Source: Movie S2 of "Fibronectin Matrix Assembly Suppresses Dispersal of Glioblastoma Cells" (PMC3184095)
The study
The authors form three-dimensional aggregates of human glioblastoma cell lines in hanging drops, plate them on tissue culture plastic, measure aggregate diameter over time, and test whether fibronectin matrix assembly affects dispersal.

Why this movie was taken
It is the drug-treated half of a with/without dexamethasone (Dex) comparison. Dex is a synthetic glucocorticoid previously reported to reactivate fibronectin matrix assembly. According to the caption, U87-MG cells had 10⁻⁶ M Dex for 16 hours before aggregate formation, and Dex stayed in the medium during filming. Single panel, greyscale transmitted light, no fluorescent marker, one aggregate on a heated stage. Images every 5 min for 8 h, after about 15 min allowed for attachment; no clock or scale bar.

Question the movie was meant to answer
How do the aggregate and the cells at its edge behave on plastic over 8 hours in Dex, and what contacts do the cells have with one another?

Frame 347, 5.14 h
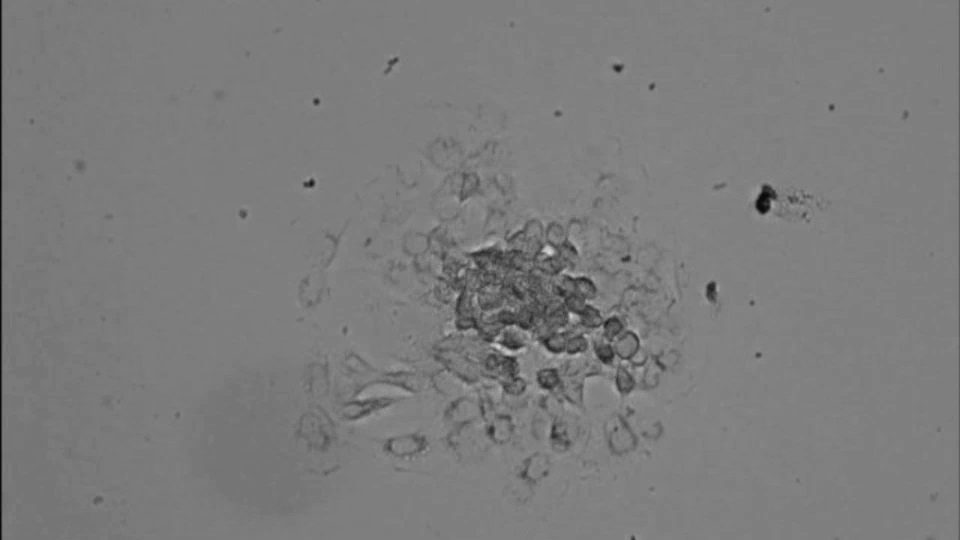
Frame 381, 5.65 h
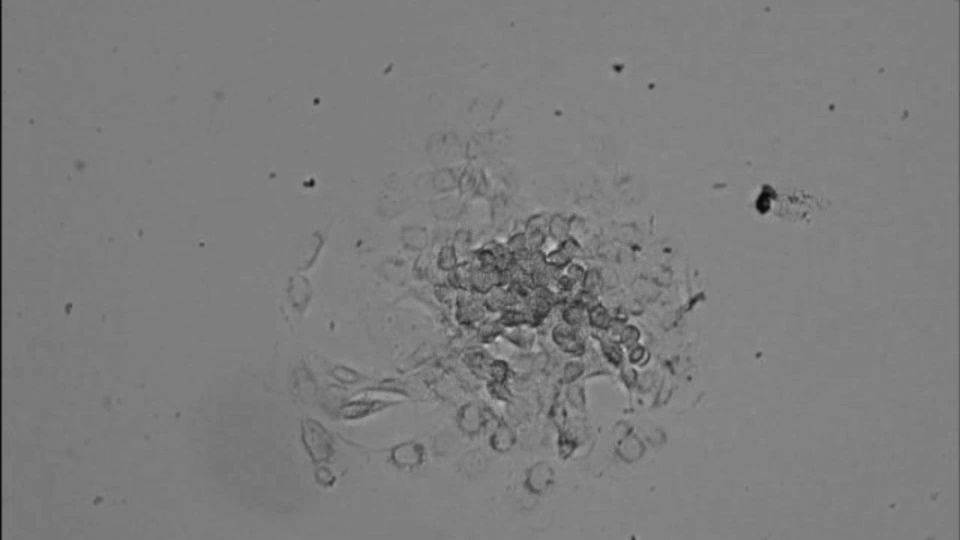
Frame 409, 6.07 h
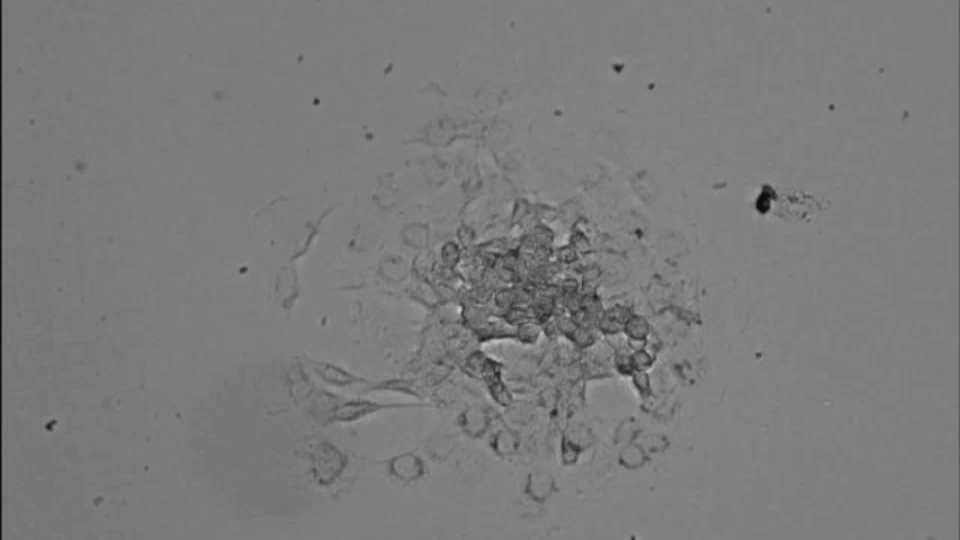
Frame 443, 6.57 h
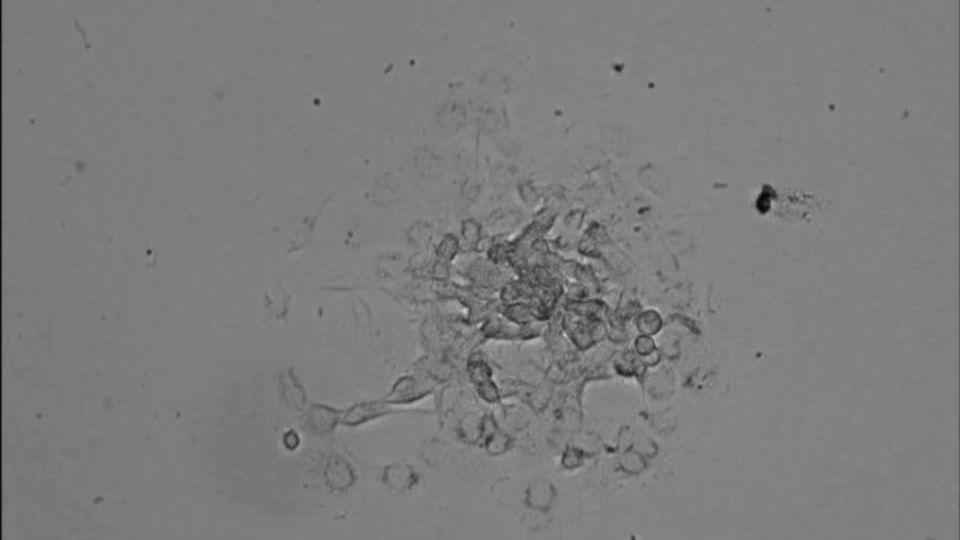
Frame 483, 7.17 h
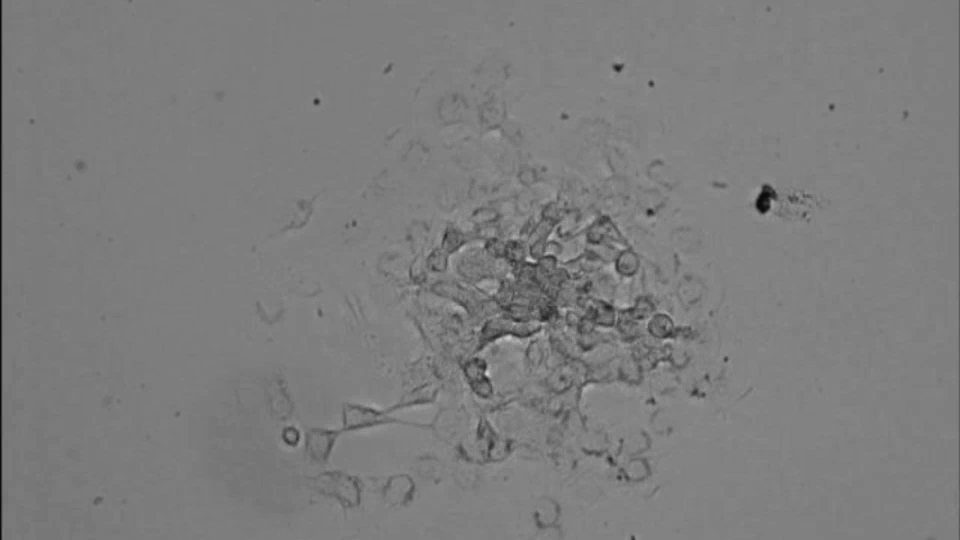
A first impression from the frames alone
The shrinking core alternately rounds up and loosens, with rounding close in time to loss of bridges or of an anchored margin. Seen: the core border smooths near 5.07-5.14 h as the upper bridges are lost, breaks into separate cells by 5.65 h, becomes a sharply bordered ball between about 7.3 and 7.5 h while its arched lower margin breaks up, and is angular again at 8.00 h. Inference: spread cells may hold the core open under tension, so losing an anchor lets actomyosin and the surviving contacts round it. This would be repeated stress release rather than steady spreading. Collapse of upper layers or focus drift could contribute.

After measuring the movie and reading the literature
Leftover tumour-cell clump briefly rounds up while dispersing
In one film of one dispersing ball of brain-tumour cells, the last dense clump had a smoother, rounder outline for about 25 minutes, but this came before the visible band of cells below it broke, and the paper's own figure indicates that these are untreated cells.

First, what is missing: causal tests (repeat aggregates, height, myosin inhibition, bridge cutting) cannot be run on this file, and the one timing test available came out against the proposed cause.

A small aggregate of U87-MG cells sheds cells for 8 h until a dense remnant about 65 pixels across is left. The first reader proposed that it alternates between rounding and loosening, with rounding tied to loss of anchors. I find one convincing rounding of two proposed, in one aggregate.

In the late episode, circularity traced at 24 settings was 0.84-0.86 at 6.3-6.9 h, dipped to 0.82 at 7.09 h, stood at 0.89-0.91 in 6 of 6 images from 7.36 to 7.75 h, and was 0.84 at 8.00 h. It is also visible by eye, and fixed debris stays equally sharp. Several results count against a strong reading. Projected area is flat. Edge contrast was no higher than before. Threshold segmentation did not resolve the episode. Seven per cent of random tracings were as round, although none also had the ball's edge contrast; that shows a distinct object, not a change in time.

The early episode, near 5.1 h, is doubtful. The arched upper border does disappear, but the traced peak comes with jumping area and thresholding shows none. "Alternately" is therefore unproven.

The arched band below the core is continuous when the ball is already round at 7.41 h, and in pieces only by 7.60-7.66 h. Its break cannot have started the rounding. A gap between ball and band opens together with rounding, and the ball moves about 6 pixels away; this could be cause or consequence.

An ordinary account fits best: remaining cohesive cells round up as neighbours separate, then are deformed again. Exposure of an already compact core is a serious rival. Rounding of cohesive cells is described by the same group (PMC4540426), and contractile nodes with failing links in mesothelioma (PMC7675981). In the source paper, read by passages with Figs 1, 5, 6, 7 and S1 opened, I found no core rounding.

The treatment label is probably wrong. Figure 6B's untreated panel is this movie's last field and its Dex panel is the companion's: 2 of 2 movies match the opposite label. Growth at 4 h, 2.05-fold here and 1.50-fold in the companion, agrees with Figure 6A. Swapped files are about 95% likely by my estimate; a mislabelled figure is the alternative. Readings that rely on Dex-strengthened contacts should be dropped.

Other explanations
1. Stress release by anchor loss, repeated (first reader): 12%. For: the ball-arch gap and thinning upper links at 7.0-7.3 h overlap rounding onset, and the ball moves about 6 px away from the arch. Against: the arch break itself came after rounding (0 of 1); the early cycle depends on the method; no recoil step seen.
2. Uncovering: cells crawl off and expose an already compact core: 25%. For: flat area and unchanged edge contrast; the thresholded mass falls from about 4840 to 3300 px at 6.84-7.26 h as a side group separates. Against: the outline changes progressively over several images. Needs height data.
3. Focus, codec or tracing artefact: 8%. For: the rise is small and thresholding does not show it; blended frames. Against: steady debris sharpness and 6 consecutive images at 24 settings, and visible by eye.
4. Dex-specific cohesion: under 5%, as Fig 6B shows this field as untreated.

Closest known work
Nearest opened: PMC4540426 (passages), same group, primary glioblastoma: cohesive cells prevented from adhering round up to spheres like liquids. Same: rounding by cohesion as a general principle. Differs: free aggregates, not a remnant on plastic. What is left as new is one transient rounding of a residual core during dispersal.
PMC7675981 (passages): mesothelioma sheets form nodules by myosin II contractility; links at the boundary of cell-free areas bear more tension and are lost. Same: dense node, strands, failing links. Differs: confluent sheets, other tumour, myosin tested.
PMC3184095 (source, passages): Dex compaction and dispersal; no core rounding found.
PMC11285874, PMC5303286, PMC5855794: search openings only. PMC3088609 and PMC4050549 (aggregate wetting, recalled) could not be opened and are untested leads.

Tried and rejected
Threshold segmentation: merges cells with the core, does not resolve either episode, and its late rise also occurs in the companion as the mask shrinks. A check returned nothing. Automated arch continuity missed the break visible by eye. Large-radius trace: peak near 5.1 h with unstable area; no null was run at that radius. My earlier wording that the ball's edge sharpened is withdrawn, since edge contrast was not higher than before. Companion as labelled control: rejected because of the probable swap. Searches found no matching event.

